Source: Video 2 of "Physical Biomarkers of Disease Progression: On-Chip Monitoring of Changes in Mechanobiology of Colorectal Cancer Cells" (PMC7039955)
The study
The authors flow suspended single cells of three human colorectal cancer lines (SW480, HT29, SW620) through a microfluidic cross-slot device, film them at high speed, and measure cell shape over time to compare mechanical properties between lines.

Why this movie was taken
Videos 1-3 are example events for the three lines; by the order in the text this one is probably HT29 (advanced primary adenocarcinoma), but the file does not say so. Untreated cells, bright field, no fluorescent marker. Single panel: inlet channels run horizontally and meet at a junction (stagnation point at its centre) near the top; an outlet channel runs down the frame. Channels are about 35 µm wide and 25 µm high, in PDMS. Conditions are probably the low-flow, shear-dominant ones (5 µl/min, methyl cellulose buffer of about 33 cP). No clock or scale bar; frame rates in the study were 7,500-260,000 per second, the rate here is not given. Many frames are duplicates.

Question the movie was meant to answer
Does a cell's shape change as it passes through the junction and along the outlet channel, and if so how and where?

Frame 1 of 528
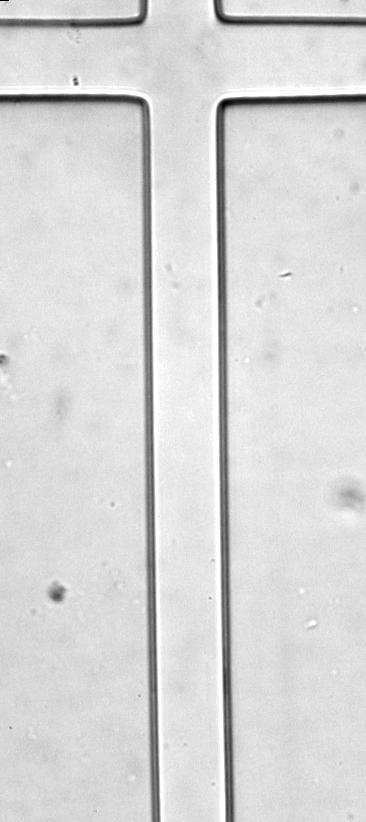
The system is a single colorectal cancer cell, probably HT29, carried in suspension through a microscopic crossroads. Detached from its neighbours and substrate, such a cell normally rounds up: the actomyosin cortex under its membrane holds surface tension, while the cytoplasm, the remaining cytoskeleton and a large, usually stiffer nucleus resist deformation from inside. Opposing streams from the two inlets meet at the junction, slow toward the stagnation point and turn into the outlets, so a cell there should be compressed along the inlet axis and stretched along the outlet axis. Further down the outlet, velocity differences between the centre and the walls should keep shearing its surface, and the methyl cellulose thickens the fluid enough to make those stresses large even at low flow.

The experiment asks how far the cell strains, where, and whether it recovers. At the study's frame rates a transit probably lasts milliseconds, too short for much active cortical remodelling, so the shape should mainly report passive viscoelasticity.

At present no cell is being loaded: the junction and the visible outlet hold only clear medium, and the small specks are too small or lie outside the channel. This frame therefore gives no resting cell shape yet.

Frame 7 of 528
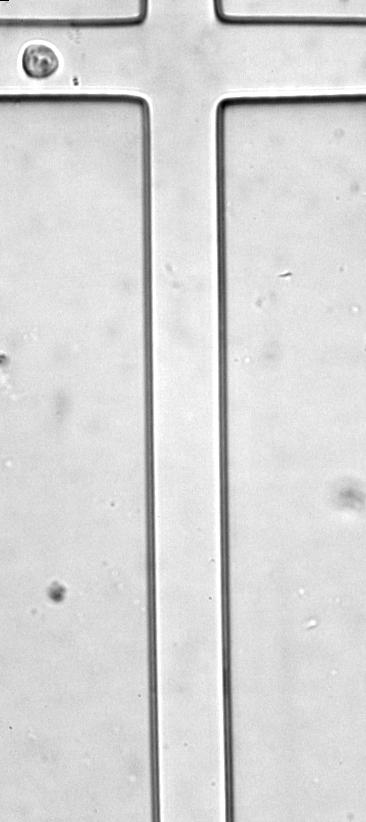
A single cell, probably HT29, has now entered from one inlet and is riding the stream toward the junction, still holding a nearly round, slightly uneven outline. It is about 18.5 µm long in its direction of travel and 17.5 µm across if the channel is 35 µm wide. It therefore spans half the channel and probably clears the walls, so any deformation should come from fluid stress rather than squeezing by the PDMS. It travels close to the inlet midline, where velocity gradients across a cell are smallest and most symmetric. Cortical tension and internal elasticity seem to balance the inlet shear with little net strain; the 1 µm difference between the two axes could be weak shear elongation or this cell's own shape.

The cell advances by a similar step, nearly 8 µm, in each of the last frames in which it is fully visible, so it has not visibly begun to slow toward the stagnation point. Its mottled interior probably reflects nucleus and organelles, which bright field cannot separate. This provides a pre-junction reference shape, though not a truly unstressed one.

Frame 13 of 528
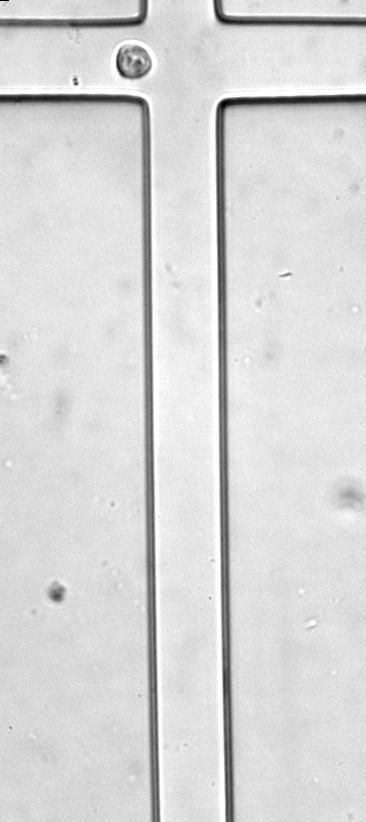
The cell has carried its rounded shape to the mouth of the junction, with its leading edge just passing the inlet corner, and the opposing stream is only starting to press on it. Its extent along the inlet has slipped from about 18.5 to 18 µm over the last few frames, while its width across the flow stays near 17.5 µm. The change is small but steady and in the direction expected for compression along the inlet axis, so the slightly rounder outline is probably the first sign of loading. Cortical tension and internal elasticity still hold the shape against nearly all of the stress.

The cell advanced by nearly equal steps of 7-8 µm per frame, with at most a hint of slowing. It has therefore barely entered the region where the opposing stream should brake it, and its front has probably only begun to feel the extensional field. It stays close to the inlet midline, so it should pass near the stagnation point, where it would linger and strain longest. The mottled interior shows no clear tumbling, as expected where shear is nearly symmetric.

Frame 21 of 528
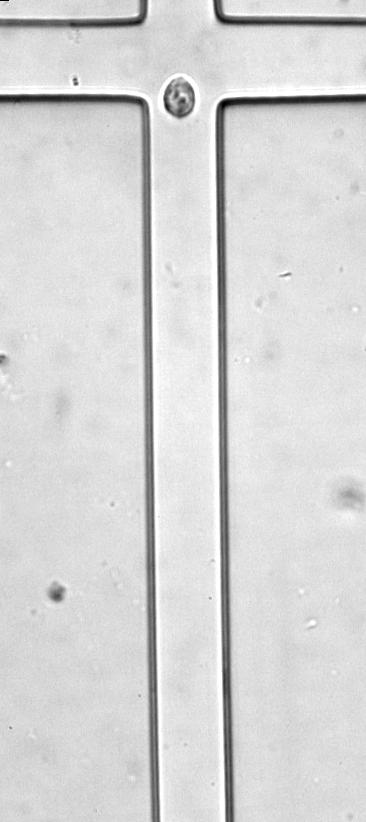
The cell is now straining: it has braked near the stagnation point, turned into the outlet and lengthened along its new direction of travel. It measures roughly 21 µm along the outlet and 16 µm across; in the inlet these same directions measured about 17.5 and 18.5 µm, so its long axis has switched to the outlet. Its projected area has risen by only about 3%, which suggests a redistribution of shape rather than swelling, although its depth is unseen.

Its step per frame shrank from about 6 µm to under 3 µm near the junction centre, then grew to about 5 µm as it entered the outlet. The elongation built up through this slow turn and subsequent acceleration, as expected if the extensional flow compresses the cell along the inlet axis. The cortex and interior probably yield as a passive viscoelastic body. Its interior pattern has also turned by about 20 degrees in the sense of the bend, so the flow rotates the cell a little as well as stretching it. The cell keeps clear of both walls, so PDMS contact is unlikely to be shaping it. It passed about 9 µm from the junction centre, on the outlet side, so it did not linger as long as an exactly centred cell would.

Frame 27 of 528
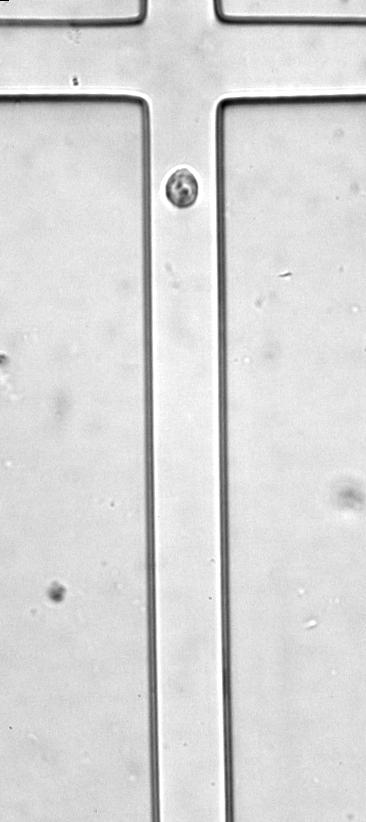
The cell has left the extensional region and is beginning to relax, though it remains elongated along the outlet. Its stretch is greatest, at about 21 by 16 µm, while its centre passes between the outlet corners. It then eases to roughly 20.5 by 17 µm, its length shrinking as its width grows. Each change is well under a micrometre, but it runs smoothly from frame to frame.

The cell gains speed until just past the corners, then holds an almost steady step of about 8 µm per frame, so the surrounding fluid has probably stopped stretching it strongly. Cortical tension and stored elastic strain in the cytoskeleton can then pull it rounder, while viscous cytoplasm and thick buffer slow that recovery. Outlet shear may also hold some of the elongation.

The trailing end stays more tapered than the front, which could be leftover strain or a fixed surface irregularity. The cell rides about 1 µm off the midline, and its interior pattern keeps turning slowly, by some 5 degrees here, while its long axis stays lined up with the outlet. It does not tumble end over end; the faster fluid on its midline side probably drives this slow turn.

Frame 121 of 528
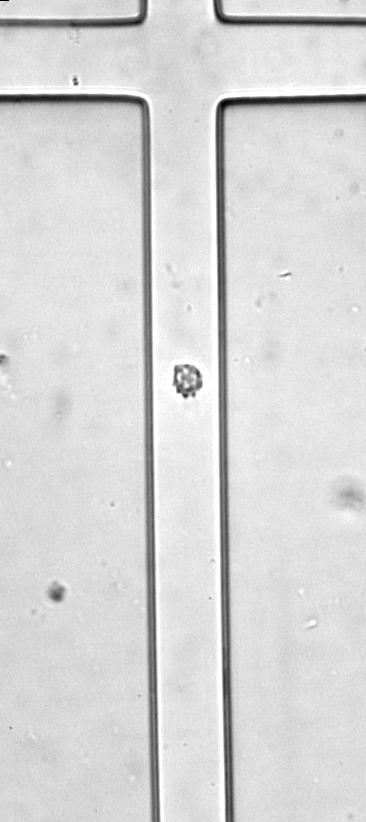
A second cell is now riding the outlet after being stretched at the junction, and it is relaxing. The first cell has already left: it eased quickly to about 19.5 by 17.5 µm, then changed little and went out of view still about 10% longer along the outlet than across. Its interior turned by a further 20 degrees or so while its long axis stayed within about 6 degrees of the outlet, so outlet shear probably held part of that elongation; slow relaxation could add to it.

The second cell came from the opposite inlet, is slightly smaller and carries several knobs 1-2 µm across, mostly on its leading side in the outlet. At the outlet corners it was a teardrop of about 20 by 14 µm, knobs included, with a pointed trailing end. It is now about 18 by 15.5 µm and that point has blunted, as expected if cortical tension and stored elastic strain pull the body rounder once extension fades. It passed within about 4 µm of the stagnation point, creeping 1-2 µm per frame before accelerating to about 8 µm, so it had longer to strain. Yet its body went only from round to about 17.5 by 14 µm, no larger a change than in the first cell.

The knobs were already present in the inlet, so the junction did not create them; they keep their places as the cell turns slowly by about 10 degrees. They are probably blebs, where membrane has detached from a weakened cortex, perhaps in a stressed cell; adhering debris is possible.

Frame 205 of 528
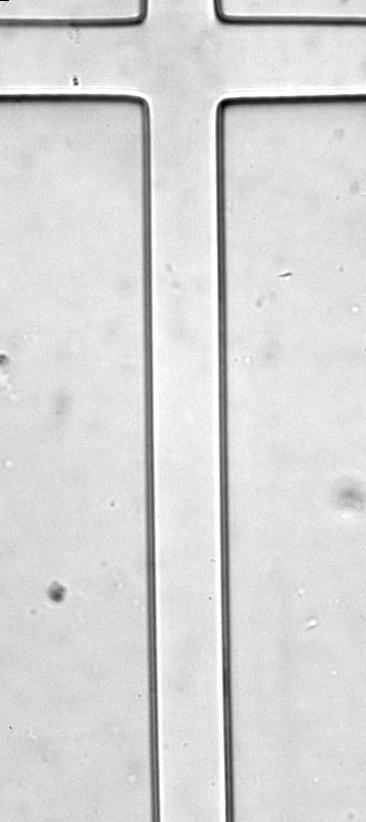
No cell is under load now: the knobbly cell has been carried out of view, and the junction and visible outlet hold only medium. Before leaving it completed its recovery. Its body, knobs excluded, was about 16 by 15.5 µm at the exit, close to the round shape it had in its inlet. Cortical tension and elasticity therefore undid nearly all of the visible strain within the outlet. Its knobs were carried round by another 10 degrees or so, and none came off. Nothing cell-sized remains on the walls, which fits brief passage in suspension without PDMS contact.

The flow that strained the cell was still running afterwards. A speck 1-2 µm across, which came in from an inlet, was carried down near the outlet midline at almost 9 µm per frame, slightly faster than the cell. The next cell should therefore meet similar stresses.

Another small particle had trailed the knobbly cell by about 35 µm and closed to under 20 µm before both left. It had entered from the same inlet after the cell, so it was not shed in the junction. Such particles could be blebs or fragments lost earlier upstream, but bright field cannot distinguish these from debris.

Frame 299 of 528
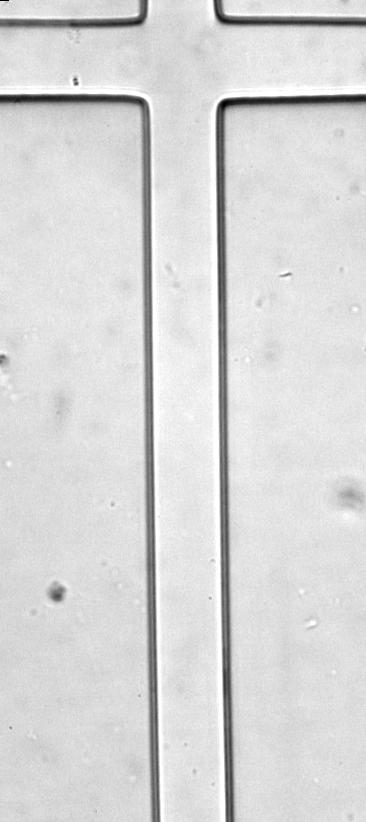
No cell is loaded during this interval, so it adds no new shape response. The junction and outlet carry only medium and small particles from start to end, and no cell has lodged in the channel.

The flow persists: a different speck, 1-2 µm across, comes in from one inlet and rides down the outlet close to the midline at a nearly constant 9 µm or slightly more per frame. That is faster than the roughly 8 µm per frame of the cells, as expected if a small particle follows the fast central stream while a cell half the channel wide averages over slower layers. The steady speed also suggests that fluid along this straight stretch is no longer accelerating, which supports the earlier reading that cells are stretched around the junction and then relax under shear alone. The speck could be a cell fragment or debris; nothing here links it to a cell.

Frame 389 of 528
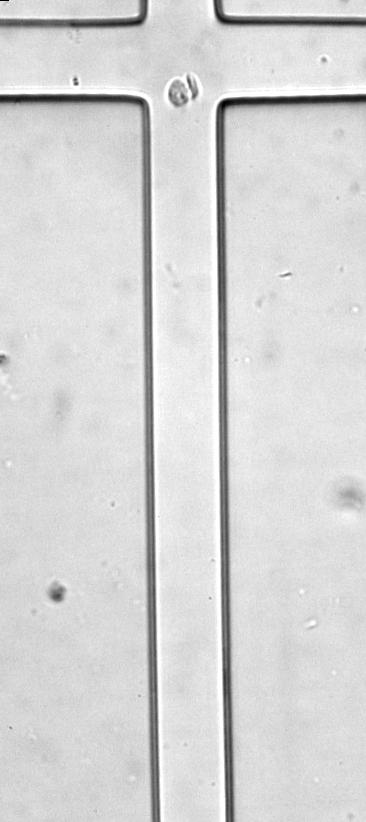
Two bodies from opposite inlets have met near the stagnation point and are turning into the outlet together, so this cell is no longer loaded by fluid alone. The larger, about 12-13 µm across and mottled, is probably a cell, though smaller than the earlier two. The other, 8-9 µm, could be a cell fragment, an apoptotic body or a small dying cell.

The small body responds more strongly. Nearly round in its inlet, it begins to lengthen across the inlet axis while still far from the cell, and reaches about 13 by 5.5 µm. Its projected area hardly changes and it becomes longer than it had been in any direction, which points to real stretching more than a flat body turning edge-on. It probably lacks the cell's stiff interior. The larger cell stays nearly round until they close up, then reaches roughly 14 by 10 µm. Both slow sharply near the centre, and their facing sides now lie parallel and almost touching, as squeezing through a thin fluid film or direct contact would produce. Adhesion is not shown. This pair is therefore a poor single-cell measurement.

Earlier in the interval a faint body about 5-6 µm across crossed alone, drew out to nearly 9 by 4 µm in the junction and left the outlet still about 8 by 4 µm. It could be soft debris or a fragment, or a flat particle that simply stayed aligned with the flow.

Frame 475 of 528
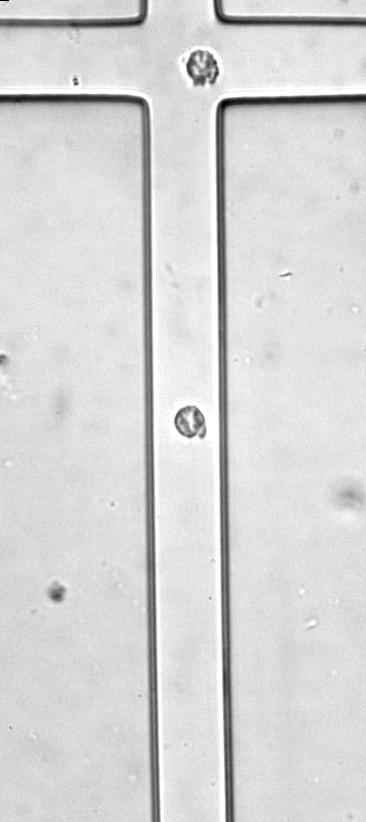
Two new cells are in the device, one relaxing in the outlet and one just entering the stretching flow. Before them the touching pair travelled out together, the small body sliding behind the larger one. The small body shortened from about 13 by 5.5 to 8.5 by 7 µm and the larger became nearly round, so both deformations were largely reversible and neither body broke.

The leading cell came from the right-hand inlet with a round body of about 16 µm, slowed to just under 3 µm per frame near the stagnation point, and reached 17.5 by 14.5 µm at the outlet corners. It is now roughly 16.5 by 16 µm, moving steadily at about 8 µm per frame. This recovery suggests that outlet shear holds little elongation in this cell, unlike the first one.

A projection on its leading side was drawn to a point at the outlet mouth and is now blunter. It is probably a bleb, softer than the body because its membrane lacks a mature cortex; an attached fragment could behave similarly. Interior and projection have turned together by about 15 degrees, toward the nearer wall, as expected for a cell 2-3 µm off the midline with faster fluid on its inner side.

The trailing cell, well separated, has braked from about 6 to 3-4 µm per frame. Its several knobs were present in the inlet and now face the outlet, perhaps through slight rotation or being pulled by the turning flow.

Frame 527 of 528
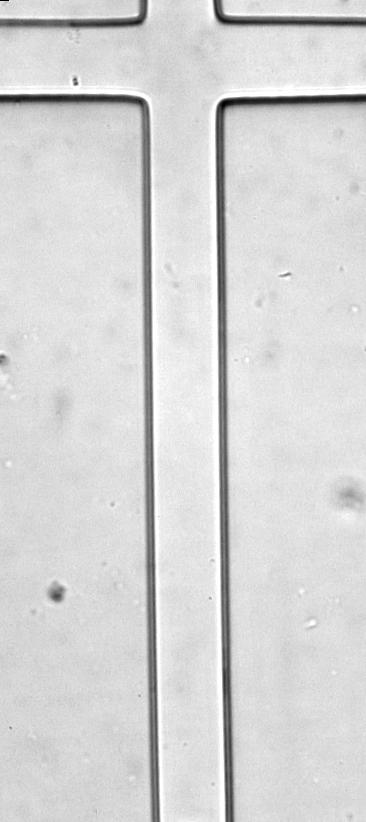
The knobbly trailing cell has been stretched, has recovered and has left, and the whole passage is visible. It slowed to about 2.5 µm per frame near the stagnation point, and its body lengthened to roughly 18.5 by 15 µm between the outlet corners. It then eased to about 17 by 16 µm and was round, near 16 µm both ways, by mid-outlet. From there to its exit it holds a steady speed of about 8 µm per frame with no clear further change in body shape, so outlet shear barely deforms it. The knobs blur these sizes. The leading cell also left with a round body of about 16 µm.

Both cells kept turning slowly on the way down. The trailing cell rotated by about 40 degrees in the outlet and the leading one by about 30, their knobs carried round from the front toward the side. Both ride slightly off the midline and turn in the sense expected from faster fluid on the inner side, as in other sheared suspended cells [PMC9576269]. The pattern cannot tell whole-body rotation from a surface rolling around its contents.

The knobs persist without visible shedding. In other cells blebs grow and retract over seconds to minutes, so during a millisecond transit they should look frozen; attached debris would too. None of the cells stuck. Overall, the single cells lengthen around the junction, then largely recover downstream.

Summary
Suspended colorectal cancer cells, probably HT29, ride opposing streams into a junction. The flow there compresses them along the inlets and stretches them along the outlet. Cortical tension, cytoskeleton and nucleus probably resist this and then restore the shape.

The first cell arrived about 18.5 µm long by 17.5 µm across (frames 6-13). It slowed near the stagnation point, was about 21 by 16 µm along the outlet between the corners (frames 21-23), eased to 20.5 by 17 µm by frame 27, and left near frame 66 still about 19 by 17.5 µm. A knobbly second cell passed closer to the stagnation point, became a teardrop of 20 by 14 µm, and left with its body nearly round (frames 79-148). A cell and a smaller body met around frame 389, distorted together and recovered down the outlet. Two more single cells passed at about frames 436-525; their bodies reached 17.5 by 14.5 and 18.5 by 15 µm and left nearly round. The kymograph shows these five passages, each starting slowly and then reaching a steady outlet speed. No cell stuck or visibly broke.

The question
Yes: cell shape changes, mainly around the junction. All four single cells lengthen along the outlet as they turn and accelerate, are longest between the outlet corners, then shorten and widen downstream (frames 13-37; 90-130; 448-475; 475-505). Three lose almost all of the elongation; the first, largest one keeps about 10%. All four also turn slowly in the outlet, in the sense expected from faster fluid on their midline side. Outlet shear alone therefore rotates the cells but deforms most of them little.

The direction of change is consistent, and the 1-4 µm changes at the junction are well above the frame-to-frame scatter of about 0.2 µm. Elongation does not rise with closeness to the stagnation point: the second cell came nearest, yet its body stretched no more than the first. Knobs blur some outlines and depth is unseen. Few cells and an unstated frame rate prevent stiffness or relaxation times, and nothing here compares lines.

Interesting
1. Three cells carried knobs or a projection before reaching the junction. They may be blebs, implying a weak cortex or stress from detachment; debris is possible. Confidence: high that knobs are there, moderate that they are blebs. Test: image membrane and F-actin dyes with annexin V before loading, and add blebbistatin.

2. The small body near frame 389 stretched from about 8.5 to 13 by 5.5 µm, starting well before contact, at nearly constant projected area, then recovered to 8.5 by 7 µm. Its larger neighbour strained less, so the small one may lack a nucleus, as a fragment would. Confidence: moderate that the stretch is real, low for the missing nucleus. Test: stain DNA and sort deformation by nuclear content.

3. The first cell kept its long axis within about 6 degrees of the outlet while its interior turned a further 20 degrees or so. A fixed imprint of the junction strain should have turned with it, so the residual elongation may be held by shear across this large cell. In the same type of device, untreated SW480 cells returned to their initial strain, while latrunculin-treated ones kept some [PMC6428867]. Confidence: low to moderate, because relaxation may simply be unfinished. Test: stop the flow in the outlet, or use a wider one, and see whether it rounds up.

